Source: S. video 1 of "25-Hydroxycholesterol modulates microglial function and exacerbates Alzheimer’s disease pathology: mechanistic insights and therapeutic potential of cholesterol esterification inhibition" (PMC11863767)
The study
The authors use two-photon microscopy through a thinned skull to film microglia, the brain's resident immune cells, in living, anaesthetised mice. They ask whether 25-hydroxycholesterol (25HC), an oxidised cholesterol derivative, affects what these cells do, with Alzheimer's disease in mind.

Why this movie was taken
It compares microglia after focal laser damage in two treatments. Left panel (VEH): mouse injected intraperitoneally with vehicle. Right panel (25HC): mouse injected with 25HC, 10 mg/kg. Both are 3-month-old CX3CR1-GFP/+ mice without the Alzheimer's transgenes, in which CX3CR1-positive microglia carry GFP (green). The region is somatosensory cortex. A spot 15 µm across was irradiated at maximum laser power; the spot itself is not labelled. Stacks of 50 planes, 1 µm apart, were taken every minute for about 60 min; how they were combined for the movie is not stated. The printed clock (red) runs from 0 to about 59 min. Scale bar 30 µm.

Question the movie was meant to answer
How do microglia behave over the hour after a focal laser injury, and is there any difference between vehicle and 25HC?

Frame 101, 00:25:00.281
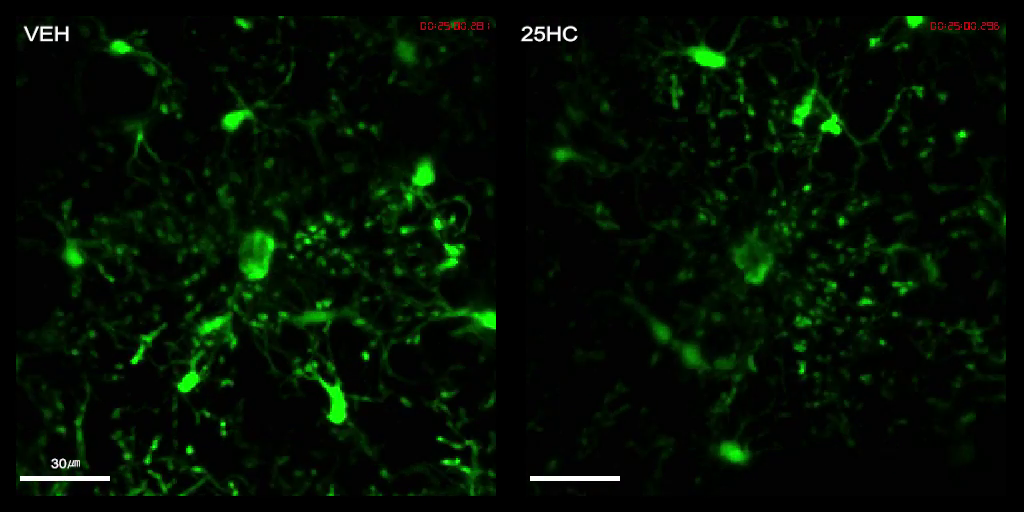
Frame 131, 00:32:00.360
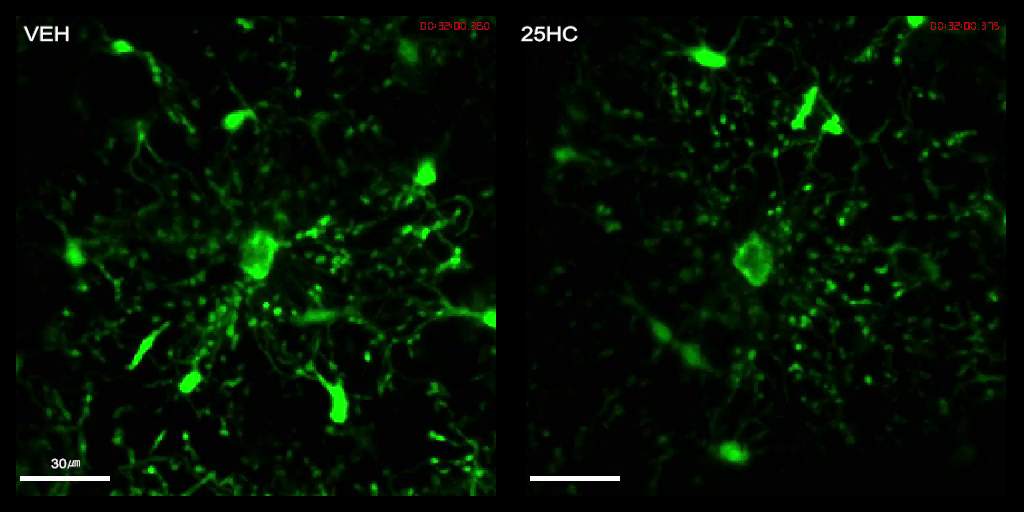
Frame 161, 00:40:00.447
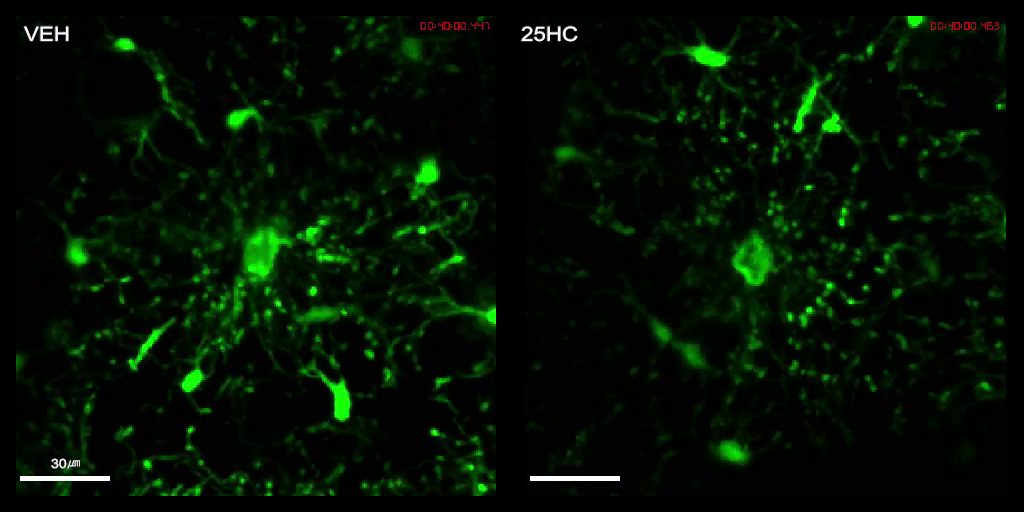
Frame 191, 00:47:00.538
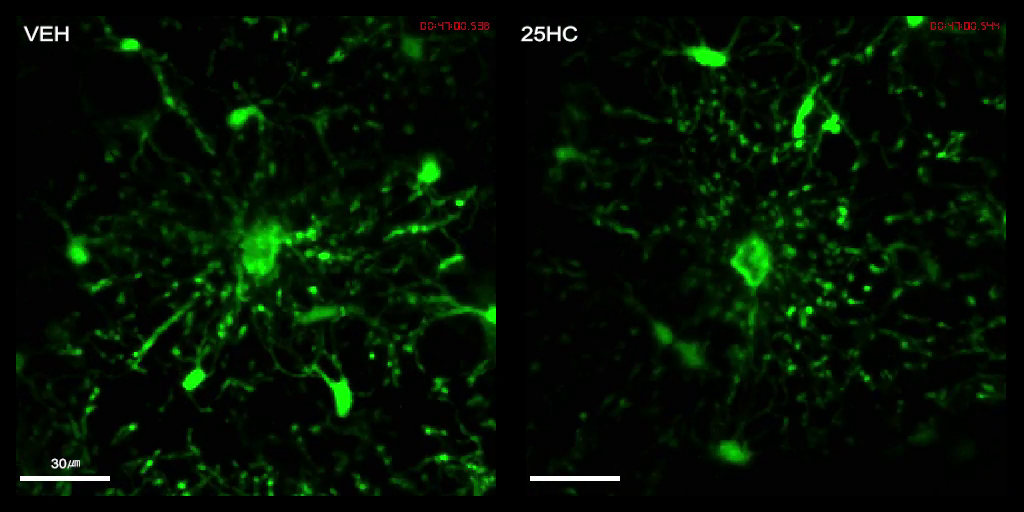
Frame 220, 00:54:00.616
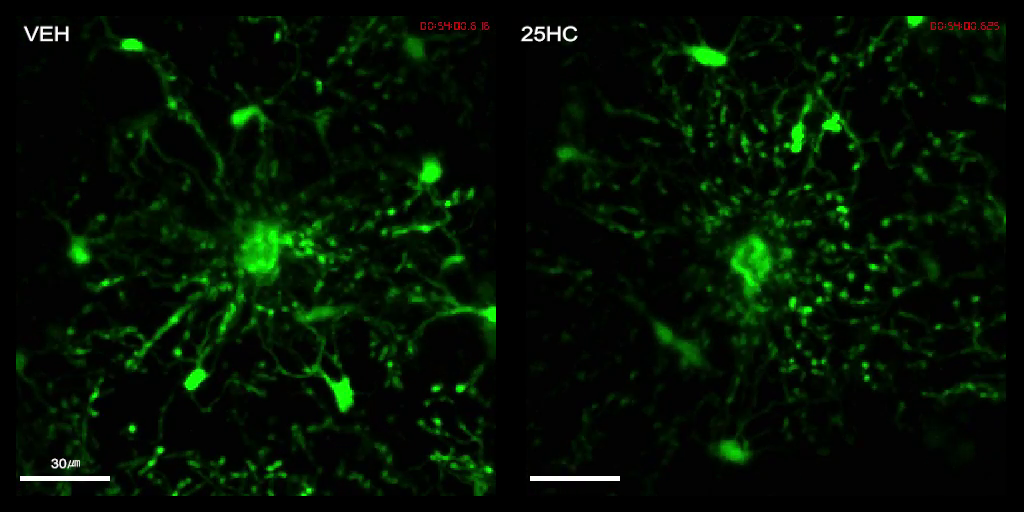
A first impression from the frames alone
A distant microglia is recruited about 20 min late and sends its branch through a nearer cell's territory as that cell withdraws. Seen: near-lesion processes turn toward the damage within 3-7 min. The upper-left cell, whose soma is roughly 85 µm from the lesion by the scale bar, starts its long beaded branch only at about 25 min and advances it about 25 µm. The branch passes beside the upper cell, whose own long lesion-facing branch had faded by about 25 min. Established: small purines diffuse tens of micrometres in seconds to tens of seconds, and microglia normally keep separate territories. Inference: a single diffusing burst would not make this cell wait so long. A relayed signal, a slowly rising source, or release of a territorial block when the nearer cell withdraws would each fit.

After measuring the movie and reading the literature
A distant microglia reaches toward damage late
After a laser injury in a mouse brain, one immune cell about 80 micrometres away held a branch tip still until about 23 minutes and then pushed it steadily toward the damage, which looks like the known slower response of distant microglia rather than an effect of its neighbour pulling back, although the cause was not tested.

What cannot be tested comes first: there is no pre-injury recording, no depth information, no signal sensor and no removal of the neighbour, so no cause is shown. The outer response in the finding's own panel is also only borderline.

One vehicle-treated microglia, its body 83 µm from the laser spot, sends a long beaded branch toward the damage. The movie holds 60 distinct one-minute images. After drift correction the branch tip stays 31 µm from its soma at 16–22 min, then advances from about 23 min at 0.79 ± 0.03 µm/min, reaching 52 µm at 49 min. No image jump accompanies this. The late advance is real, in one cell of one tracked. The branch is not new: it is present in the first frame, and a faint extension came and went by about 14 min.

The nearer cell withdraws only partly. Its left hooked process fades at 14–17 min and its left branch dims, yet a stalk stays and its right branch brightens to the end. The far branch passes about 16 µm beside it in projection.

If the neighbour's retreat were the cause, lateness should be confined to that pair. With their sectors removed, the outermost vehicle tissue still moves inward more at 15–35 than at 0–10 min (95% interval of the difference 0.017 to 0.104 µm/min), though its late speed alone, 0.033 ± 0.021, is weak. At 55–70 µm late inflow is clear in 3 of 5 non-transgenic panels, borderline in the vehicle panel, absent with 25HC plus Avasimibe, and within noise in both 5XFAD panels.

Several results count against a tidy distance rule. In the 25HC panel the 70–90 µm ring moves by 10–15 min. Some branches at 55–70 µm start at once. The 5XFAD panels also give positive late-minus-early differences because their early values are negative. Off-centre origins give inward values as well. So I claim a weak, late outer component, not a travelling front.

The source paper pools everything into a response index and does not discuss this; Fig. 2B shows the field unmarked, and the supplements viewed add nothing. The nearest paper, PMC7769883, found in 11 control mice that movement beyond 50 µm follows a separate, sustained course after near processes converge. It does not report a 20-minute silence.

I read the cell as a new example of that known outer response (0.65). Relay or a slow source could underlie it, untested. Territorial release remains possible from one pair (0.08). Stacks with a pre-injury baseline, and ablation of the nearer cell, would decide.

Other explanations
1) Territorial release by the neighbour: 0.08. For: U's hook fades at 14-17 min, before UL's advance, and UL's tip ends near U's former left branch in projection. Against: U keeps a stalk and strengthens on the right; UL was 19 um from U's soma at onset; late-early difference survives removal of the UL/U sectors. n = 1 pair; removing the neighbour cannot be tested here.
2) Relayed or slowly rising signal: about 0.35 as a component of the main explanation, not exclusive of it; no sensor or blocker, so neither supported nor refuted.
3) Normal surveillance that happens to point inward: 0.15. For: onset varies among far branches at similar distance, and there is no pre-injury or uninjured recording. Against: 25 min of steady advance.
4) Depth drift or projection revealing an existing branch: 0.08. Against: tip moves continuously, soma brightness stable, no step. Stacks are not available.
5) 25HC: does not apply, the cell is in the vehicle panel.

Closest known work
PMC7769883 (opened), nearest: in vivo laser injury, 11 control mice, 62 min. Same: processes within about 45 um converge in 20-30 min; movement beyond 50 um has a different time course and outlasts convergence (Fig. 6J-L, Ext. Fig. 6-1, read as text and legends, image not seen). It suggests weaker distant signals. Differs: population optic flow; outer movement is already 0.96 a.u. at 10-20 min, above its 34-62 min value of 0.62, so it does not report a 20 min silence. Left as new: one cell's reach-stall-advance time course beside a partly withdrawing neighbour, n = 1.
PMC7798195 (opened): slice damage, response time not correlated with distance, process tips 35-50 um away; speaks against simple distance scaling in that range.
PMC6513965 (opened): process ring approaches at constant velocity, no correlation with mean soma distance.
PMC4424843 (opened): 20 min imaging; passages read do not address late distant cells.
PMC12157663 (abstract opening only): CD72 and microglial tiling; no injury test seen.

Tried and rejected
Uncorrected positions (somata shift up to about 16 px). Automatic tip after 49 min merges with other signal. First breakpoint of 20 min used those points; refitted on minutes 16-49, with dropout points removed, to 23 min. WT_Veh top-cell kymograph gave no clear second case. Off-centre origins are a poor null because true convergence leaks in, but they also did not support specificity. Tangential flow is usually small but reaches 0.17 um/min in one 25HC ring at 10-15 min. My earlier statement that VEH repeated clearly and that delay grows with distance was withdrawn after a check. Left-hand soma track jumped and was excluded. All 10 searches were used.

